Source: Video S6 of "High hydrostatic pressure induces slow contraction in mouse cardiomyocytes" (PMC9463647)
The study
The authors isolate living ventricular cardiomyocytes from adult C57BL/6J mice, place them in a high-pressure chamber on a microscope, and ask how pressures of up to 20 MPa affect cell shape, sarcomere length and intracellular calcium.

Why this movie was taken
It is the drug-treated counterpart of a movie at the same pressure in normal Tyrode solution. A cardiomyocte is filmed at 20 MPa in Tyrode solution containing BDM (2,3-butanedione monoxime), a non-selective myosin ATPase inhibitor that weakens the actin-myosin interaction; the paper gives 50 mM as the high concentration used. Imaging is described as bright-field (40x objective), with no fluorescent marker; the cell appears bright on a dark background. The paper describes sarcomeres as a striped pattern. Single panel, room temperature, 1 frame per second; the printed clock runs from 00:00 to 03:00 (min:s). Scale bar 20 µm. The moment of pressure application is not marked in the two frames seen.

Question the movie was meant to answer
With myosin ATPase inhibited, does the shape or length of the cell change over time at 20 MPa, and if so, how?

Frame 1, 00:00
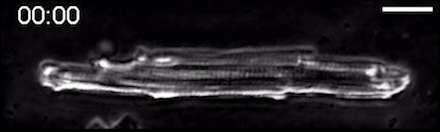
This adult mouse ventricular cardiomyocyte is long, slender and apparently relaxed: about 148 µm from end to end and 20 µm at its widest, with fine cross-striations over its middle and lengthwise bands that follow its myofibrils. The striations repeat every 1.91 µm or so, a spacing expected of resting sarcomeres, and show that neighbouring sarcomeres are still in register. The rod shape argues against hypercontracture, in which injured myocytes collapse into short, rounded bodies. The stepped edges probably mark where the cell joined its neighbours at intercalated discs before isolation.

In a normal beat, depolarisation opens L-type calcium channels and the entering calcium releases more from the sarcoplasmic reticulum. Calcium on troponin C shifts tropomyosin, myosin heads cycle on actin, and thousands of sarcomeres in series and in parallel shorten the cell, until SERCA and the sodium-calcium exchanger remove the calcium. BDM acts mainly late in this chain, holding myosin in weakly bound states, although it also alters L-type calcium channel activity and sarcoplasmic reticulum calcium load (PMC4760411).

The experiment therefore asks whether 20 MPa changes cell length when cross-bridges can barely generate force. Shortening driven by myosin should be suppressed; passive compression or swelling need not be. One frame cannot show whether pressure is already on, or whether calcium is at rest.

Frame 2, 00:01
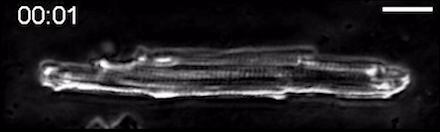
The cardiomyocyte holds its length over this second: both ends, the stepped edges and the striated middle keep their positions, so its sarcomeres show no net shortening or lengthening. That fits a cell whose myosin heads are mostly held in weakly bound states, but a resting myocyte without BDM could look the same, because low calcium leaves tropomyosin blocking most actin sites. Stillness alone therefore does not yet demonstrate the drug's effect.

The one-second spacing limits the reading further. A mouse twitch at room temperature typically rises and relaxes within a few hundred milliseconds, so a brief beat could fall between frames. A sustained contracture, or a slow shortening building over the three minutes, would not be missed, and those are the responses to watch for. With the moment of pressurisation unmarked, this second cannot be assigned to before or after pressure took hold.

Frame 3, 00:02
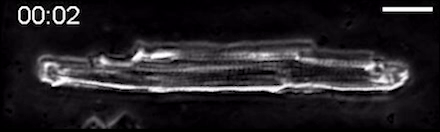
The cardiomyocyte is abruptly shifted or rolled as a body, but its sarcomeres do not visibly shorten. The whole cell moves sideways by about 2 µm, while the debris beside it moves only 0.4 µm that way and slides about 1.2 µm parallel to the cell, so the medium or the chamber window has moved too. Its lower border looks straighter and its surface ridges are redistributed, yet the end-to-end length stays near 148 µm and the striation spacing is about 1.90 µm, against 1.91 µm just before. Myosin-driven contracture should instead draw the ends together and close up the striations. Fainter striations probably reflect a changed focal plane or tilt, so they are not evidence of lost sarcomere order.

This jolt probably marks pressurisation. In the paper's companion movies, pressurised cells without BDM show a similar disturbance at 00:01 to 00:02, and the unpressurised cell shows none, although no gauge reading confirms it here. If 20 MPa did arrive now, passive compression would be hard to see: water loses about 1% of its volume at this pressure, which for a cell compressed equally in all directions means under 0.5 µm of length. A large shortening would therefore need another cause, such as force-producing cross-bridges.

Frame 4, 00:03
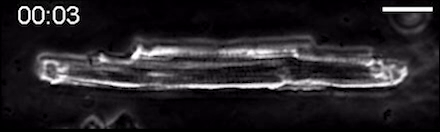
The cardiomyocyte keeps drifting as a whole, with no sign that its sarcomeres are shortening. It moves another 0.8 to 1.5 µm sideways in the same direction, farthest at the end nearer the scale bar, so the cell also swings slightly. Both ends slip 0.2 to 0.4 µm the same way along the cell's axis, as the debris does, so the distance between them stays near 148 µm. Active shortening would instead pull the ends toward each other and, at near-constant volume, thicken the cell, but its width is essentially unchanged.

The displacement therefore spans at least two seconds. An out-of-focus particle has also appeared in the medium nearby, so moving fluid, perhaps with a focus shift, is a likelier cause than a twitch; pressurisation probably drives both. Striations are faint in the middle, but their spacing can still be read along the upper border and remains about 1.90 to 1.91 µm. In the companion movie that appears to be the 20 MPa counterpart without BDM, sarcomeres have already shortened from 1.91 to about 1.84 µm by this clock time. If pressure acts here too, the BDM-treated sarcomeres are not following.

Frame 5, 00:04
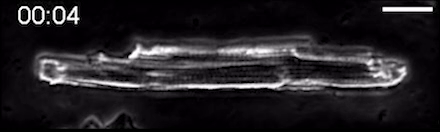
The cardiomyocyte has nearly stopped drifting sideways and still shows no convincing shortening. Its long edges stay in place and its width is unchanged. Both ends slip about 0.35 µm the same way along the cell's axis, and nearby debris moves about as far in that direction. This is therefore a small shift of the whole field, not one end being drawn in by contraction. The out-of-focus particle has left the field, which supports moving fluid as the cause of the earlier displacement.

Even if one end had withdrawn by this much while the other stayed still, it would be about 0.25% of the cell's length. Shared among roughly 80 sarcomeres in series (at the 1.9 µm spacing seen here), it would be only a few nanometres per sarcomere, whereas mouse myocytes typically shorten by several percent in a twitch. It is also close to what passive compression at 20 MPa could produce, so such a change could not be assigned to myosin. The middle striations remain visible, so sarcomere register persists there.

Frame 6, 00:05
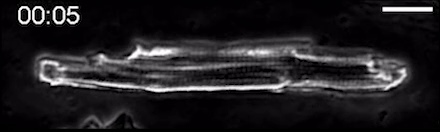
The cardiomyocyte now swings part of the way back toward its starting position, without its sarcomeres shortening measurably. The cell moves sideways by 0.4 to 0.7 µm, opposite to the displacement of 00:02 and 00:03, with both borders and the internal lengthwise bands going the same way. The two ends stay about 148 µm apart and the debris beside it hardly moves. If the cell were thickening as its sarcomeres shortened, its borders would separate. Bright edges strengthen in some stretches and fade in others, as expected if a loosely attached cell tilts or the focus changes, so the surface ridges have not necessarily been remodelled.

Because nearby debris stays put, this is motion of the cell itself. It probably recoils on its attachments after being pushed, or eases back as the flow dies away; uneven force within the cell is possible, but nothing here requires it. The two ends have not drawn closer, which weakens the case for an early, progressive contraction. Cross-striations still run through the middle, so sarcomeres there remain in register.

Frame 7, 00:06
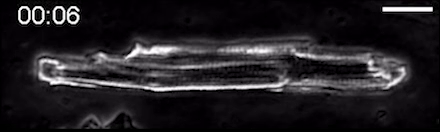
The cardiomyocyte still does not shorten measurably: its ends remain about 148 µm apart, so its sarcomeres show no net length change along the cell. The whole cell shifts sideways by roughly half a micrometre, reversing the recoil of 00:05, and the debris beside it moves almost as far in the same direction. This is mostly a small movement of the chamber or field, not a roll, a bend or the thickening expected when sarcomeres shorten at near-constant volume.

The tips, the stepped edge and the debris also slip together by 0.2 to 0.4 µm along the cell's axis. Local sarcomere shortening could move one such landmark relative to its neighbours, but here they share the motion to within about 0.2 µm, so no stretch of the cell is clearly being drawn in. Striations persist at about 1.91 µm, so sarcomeres keep their length and register. The cell has stayed extended through these seconds, consistent with BDM limiting cross-bridge force but equally with a resting cell.

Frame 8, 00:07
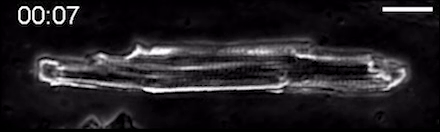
The cardiomyocyte keeps its length again, with its ends still about 148 µm apart, so its sarcomeres show no net shortening. The whole cell, including both tips, the myofibril bands and both borders, moves 0.3 to 0.5 µm toward the debris beside it, while that debris moves only about 0.1 µm the same way. Sarcomere shortening at near-constant volume should spread the borders apart, but they travel together. The part not shared with the debris is probably the cell easing back again after its displacement, close to the limit of what the movie resolves.

The lower border now dims more sharply toward the end farther from the scale bar, making a step stand out. This is probably a tilt or focus change, since a distant speck of debris also alters; a membrane bleb would be expected to bulge outward, and none is visible. Striations persist, so sarcomeres remain in register. Nothing yet separates BDM's effect from ordinary rest.

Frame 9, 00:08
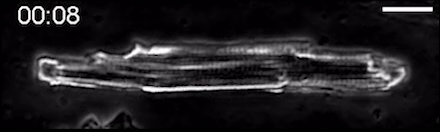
The cardiomyocyte still holds its length, so its sarcomeres show no measurable net shortening. Its tips, surface bump, myofibril bands and borders all shift about 0.3 µm sideways and 0.1 to 0.4 µm along the axis, and the neighbouring debris moves the same way by the same amount. The chamber or field has therefore shifted slightly, and the cell has not changed position relative to its surroundings. This does not argue against the slow easing back suggested at 00:07.

An axial slip deserves a check, because local sarcomere shortening could also carry surface landmarks along the axis. Here both tips and the debris share it, the end-to-end distance is unchanged within measurement error, and the cell does not thicken. Striations persist in the middle, and no slow contracture is emerging yet.

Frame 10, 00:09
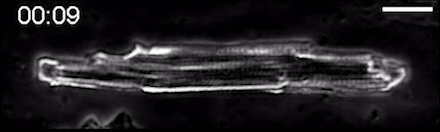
The cardiomyocyte again keeps its length, so its sarcomeres show no net shortening. The whole cell moves sideways by 0.15 to 0.26 µm, slightly more at the end nearer the scale bar, while both tips keep their positions along the cell's axis. The debris beside the cell moves about 0.1 µm the same way, so part of this is again a field shift. Contracting myofibrils should instead draw the tips inward, and at near-constant volume the ends would widen; neither is visible.

A small speck in the medium close to the nearer end slips by about 1 µm along the cell's axis, but the tip does not follow, so slight fluid motion does not drag the cell along. The repeating striations near this end remain distinct, so sarcomeres there are still in register. At nine seconds there is no sign of a developing contracture, but rest and BDM inhibition still cannot be told apart.

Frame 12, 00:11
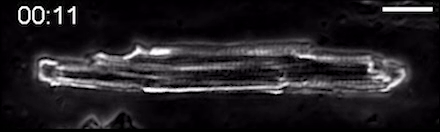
The cardiomyocyte keeps its length while it creeps sideways, so its sarcomeres show no net shortening over these two seconds. Both tips, the stepped edges and the lengthwise myofibril bands move together toward the cell's starting position, by about 0.1 µm at the far end and 0.35 µm at the end nearer the scale bar, while the neighbouring debris stays still. Their axial positions do not change and the striations remain in register. A 1% contracture would move the ends about 1.5 µm closer together, which would be visible here.

The cell therefore swings back slightly, mostly at the end that had been pushed farthest. Elastic recoil of its attachments, or slow settling on the chamber floor, would explain this without any force from myosin. Faint specks around the cell still drift by about a micrometre from frame to frame, but the cell does not follow them, so they probably move in the fluid or at another depth. Rest and BDM inhibition still look alike.

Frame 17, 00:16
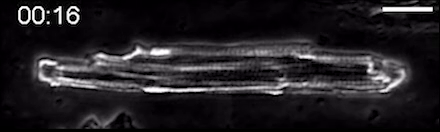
The cardiomyocyte holds its length for five more seconds, so its sarcomeres neither shorten nor lengthen measurably. Both tips, the middle and the shoulder step continue to creep together toward the cell's starting position, by 0.1 to 0.25 µm, and more slowly than before; this decelerating recoil carries the whole cell and leaves striation spacing at about 1.90 µm. The middle of the lower border dims while its two bumps stand out more, probably from slight tilt or focus change and not membrane remodelling.

This also bears on calcium waves. In other isolated myocytes, calcium-overloaded sarcoplasmic reticulum can launch a wave at roughly 100 µm/s, so a band of shortened sarcomeres would take over a second to cross a cell this long. Such bands could be caught at one frame per second, but none appears. Calcium may be quiet, or BDM may be uncoupling a wave from force; without a calcium indicator, these look identical.

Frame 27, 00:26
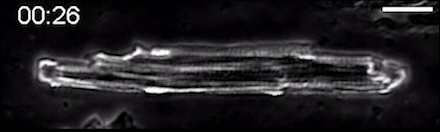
The cardiomyocyte stays at its resting length for ten more seconds, with no detectable shortening, lengthening or swelling. Its tips and middle creep sideways together by only about 0.1 µm, so the recoil from the early displacement is dying away, and the width is unchanged. Faint specks in the medium still wander without carrying the cell along.

With cross-bridge force low, resting length is probably set mainly by titin and the cytoskeleton, and nothing here suggests that this balance is shifting. In skinned skeletal fibres, relaxed tension is likewise insensitive to pressure, at least up to 10 MPa (PMC10003533). The steady width and absence of visible blebs also argue against marked swelling or gross membrane failure, although cell thickness cannot be seen. Striations persist in the middle and near the end closer to the scale bar, so sarcomeres there stay in register. A slow contracture shortening the cell by even 0.1% per second would by now have drawn the ends about 1.5 µm closer, which is not seen. If the jolt at 00:02 was pressurisation, the cell has now resisted it for over 20 seconds.

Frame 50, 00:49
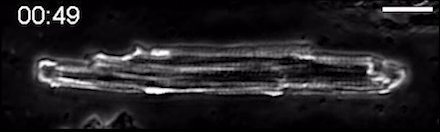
The cardiomyocyte keeps its resting length and shape for another 23 seconds, so its sarcomeres show no progressive shortening or lengthening. The end farther from the scale bar keeps its blunt outline while specks in the medium wander past it. The tips, shoulder step and long borders all creep sideways together by a further 0.15 to 0.2 µm, which is the tail of the cell's slow recoil and leaves the distance between its ends unchanged. A drift in length of more than about 0.5 µm, or 0.3% of the cell, should have shown, so any slow contracture would have to be slower than roughly 0.02% per second.

The steady length also argues against rigor developing. When a myocyte runs out of ATP, myosin heads lock onto actin even without a calcium rise and the cell shortens, usually within a minute or so of onset. The persisting striations and straight myofibril bands likewise give no sign of gross sarcomere disruption. BDM probably helps keep force low, but a quiescent, ATP-replete cell would look the same without it.

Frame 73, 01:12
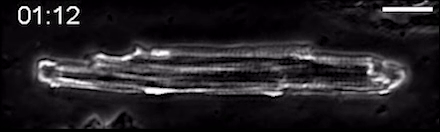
The cardiomyocyte holds its resting length and width for another 23 seconds, so its sarcomeres still show no sustained shortening or lengthening. Both tips, the shoulder step and the bright boundary inside the end nearer the scale bar stay in place while specks wander through the medium. The striations remain in register. Any net length change is below about 0.5 µm, or some 6 nm per sarcomere if shared among 80.

This long stillness also bears on the cytoskeleton. In other cells, high pressure can disassemble microtubules, usually at pressures above 20 MPa. If that were starting here, the cell might soften without changing its outline, because titin and the intermediate filaments would still hold the sarcomeres. Unchanged shape therefore does not prove an unchanged interior. Nor does it isolate BDM's effect, which needs comparison with pressurised cells in Tyrode alone.

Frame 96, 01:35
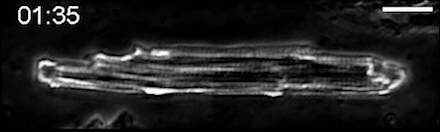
The cardiomyocyte keeps its resting length and width for another 23 seconds, so its sarcomeres show no net shortening or lengthening. Both tips, the shoulder step and the bright boundary inside the end nearer the scale bar stay where they were to within about 0.1 µm, and striations persist along the middle and upper border. The lower border dims slightly in places, probably from focus or tilt.

Two influences may be acting on the same cross-bridge step. BDM stabilises myosin with ADP and phosphate still bound, before the head generates force. Pressure also acts around phosphate release, but its effect depends on activation: in skeletal muscle it lowers the force of maximally activated fibres, leaves relaxed tension unchanged, and increases the force of submaximal contractions such as twitches, which is attributed to greater calcium release (PMC10003533). A partly activated cell could therefore pull harder under pressure even though fully engaged cross-bridges pull less. Neither calcium nor bound heads can be seen here, so which influence, if either, keeps this cell extended stays open.

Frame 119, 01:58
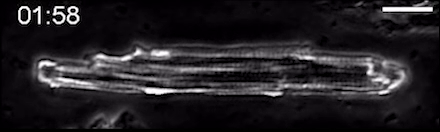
The cardiomyocyte keeps its resting length and width for another 23 seconds, so its sarcomeres show no net shortening or lengthening. Its blunt end farther from the scale bar keeps its outline and position, the opposite tip and shoulder step also stay put, and striations persist in the middle. Only the specks and neighbouring debris shift or change appearance, without carrying the cell along.

By nearly two minutes, slower faults could begin to matter. In other preparations, pressure slows membrane ion pumps such as the Na⁺/K⁺-ATPase, though usually at higher pressures than this. If sodium accumulated here, the sodium-calcium exchanger would extrude less calcium, and the cell might eventually swell or contract. No widening or blebbing is seen, so gross volume control appears intact, although thickness is hidden. In the paper's calcium recording at 20 MPa, the authors report constant calcium fluorescence, which makes a large calcium rise unlikely. That recording is of other cells and runs for only half a minute, and in this cell BDM would blunt the shortening that normally reveals a modest rise.

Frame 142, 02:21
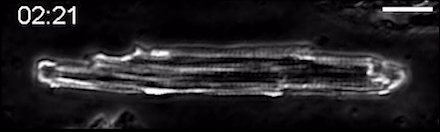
The cardiomyocyte keeps its resting length and width for another 23 seconds, so its sarcomeres still show no sustained shortening or lengthening. Both tips, the shoulder step, the notch in the lower border and the bright boundary inside the end nearer the scale bar also keep their spacing from one another. This adds to the end-to-end measurement: one weakly activated stretch of sarcomeres could shorten by pulling out its more compliant neighbours, leaving total length unchanged, and no such exchange is visible.

Force therefore appears low or balanced along the whole cell, and the persisting striations show that sarcomeres remain in register. BDM probably contributes by limiting cross-bridge cycling. That should spare ATP, but BDM also inhibits mitochondrial respiration in mouse ventricular myocytes (PMC4760411), so its net effect on ATP, and on how soon rigor would set in, cannot be assumed. A quiescent myocyte uses little ATP in any case, and there is no sign of rigor here. Only the specks in the medium move.

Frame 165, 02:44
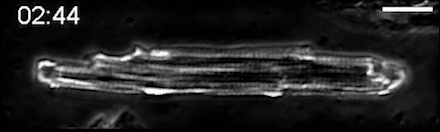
The cardiomyocyte keeps its resting length and width for another 23 seconds, so its sarcomeres again show no net shortening or lengthening. Both tips and the shoulder step stay in place, and striations persist along the upper border and middle at about 1.90 µm.

If 20 MPa has been acting throughout, the passive parts of the cell (titin, microtubules, membrane and cell water) have changed its length by no more than about 1% on their own. The large shortening of the pressurised companion cell without BDM then most likely needs working cross-bridges. The trigger is narrower than it first seemed: the authors report constant calcium fluorescence at 20 MPa, so pressure probably acts without a large calcium rise, perhaps by shifting tropomyosin or releasing myosin heads from their resting, folded-back state. BDM acts mostly downstream of these routes, so a still cell cannot say which, if any, is engaged. Its side effects on calcium handling also mean that the force step may not be the only one it blocks.

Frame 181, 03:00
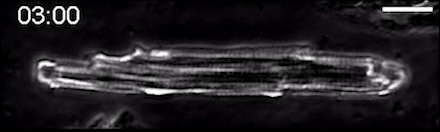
The cardiomyocyte ends the movie at its resting length: over these last 16 seconds its tips, shoulder step and the bright boundary inside the end nearer the scale bar stay in place, and its striations persist. Across the full three minutes the cell as a whole was pushed about 3 µm sideways in the first few seconds, then crept part of the way back, quickly at first and ever more slowly, but its sarcomeres never visibly shortened in a sustained way. Its ends remain about 148 µm apart, and the striation spacing is 1.90 µm against 1.91 µm at the start, without thickening, blebbing or collapse into a rounded form.

For this cell, then, the answer is no sustained change in length or shape at 20 MPa with BDM present. In the companion movie without BDM that appears to be its counterpart, sarcomeres shorten by about 9%, from 1.91 to 1.75 µm. The simplest reading is that, with BDM, too few myosin heads reach force-generating states to overcome the passive stiffness of titin and the cytoskeleton. BDM's effects on calcium handling would still need excluding, for example with a calcium indicator or a more selective myosin inhibitor.

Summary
In a normal beat, calcium on troponin C frees actin sites, myosin heads cycle, and sarcomeres in series shorten the cell. BDM holds myosin in weakly bound states, so cross-bridges generate little force. Length is then set mainly by titin and the cytoskeleton.

This cardiomyocyte began as an extended, striated rod about 148 µm long, with striations every 1.91 µm. At 00:02 and 00:03 it was pushed sideways by about 3 µm, and nearby debris moved too. Pressurised companion cells are disturbed at the same clock time and an unpressurised one is not, so this probably marks pressurisation. From 00:05 the cell swung part of the way back, at first amid small shifts of the whole field. From 00:11 to 03:00 it crept back a further 0.6 to 0.9 µm, ever more slowly, with tips, borders and myofibrils moving together. Recoil of its attachments or settling would explain this. The sarcomeres never visibly shortened in a sustained way, and the cell neither thickened, blebbed nor rounded up. A brief twitch between frames could have been missed.

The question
With BDM present at 20 MPa, this cell showed no sustained change in length or overall shape. Its bright outline measures 147.4 µm at 00:00 and 147.0 µm at 03:00, and striation spacing stays within about 1% (1.91 to 1.90 µm). In the companion movie that appears to be its counterpart without BDM, the same measurement falls by about 9%, from 1.91 to 1.75 µm, with most of the fall within four seconds of the disturbance.

The movie answers the descriptive question clearly for one cell. Set beside the companion cell, it supports working cross-bridges as necessary for pressure-induced shortening. Two cells do not exclude variation between cells, the pressure onset is not marked, and BDM also affects L-type calcium channels, sarcoplasmic reticulum calcium load and mitochondrial respiration (PMC4760411). Calcium is not seen here, though the authors report constant calcium fluorescence at 20 MPa in other cells.

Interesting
1. The lower border has two bumps at 00:00, looks almost straight at 00:03, and shows one bump again faintly at 00:05 and both clearly by 00:16. The membrane or its attachment could be relaxing, but tilt or focus after the early push is likelier (low confidence). Membrane dye and z-stacks, with and without a pressure step, would separate these.

2. A bright stepped boundary is clear just inside the end nearer the scale bar from about 00:05 onward, and the tip continues beyond it. It could be an intercalated-disc step or a retained fragment of a neighbouring cell (low to moderate confidence). Staining for N-cadherin and connexin 43 would test this.

3. Striation spacing falls by slightly under 1% in the first ten seconds and then stays level. Passive compression should account for about 0.3%; tilt, focus or a little residual cross-bridge force could supply the rest (low confidence). Pressure steps at fixed focus, with a more selective myosin inhibitor, would test this.

4. No travelling band of shortened sarcomeres appears in three minutes, although a calcium wave should take over a second to cross the cell. From 00:12 on, no stretch moves along the axis by more than 0.1 µm between frames. The absence of wave-like shortening is fairly certain, but quiet calcium is not, because BDM could hide a wave. Fast calcium imaging under pressure, with BDM and with a more selective myosin inhibitor, would distinguish them.

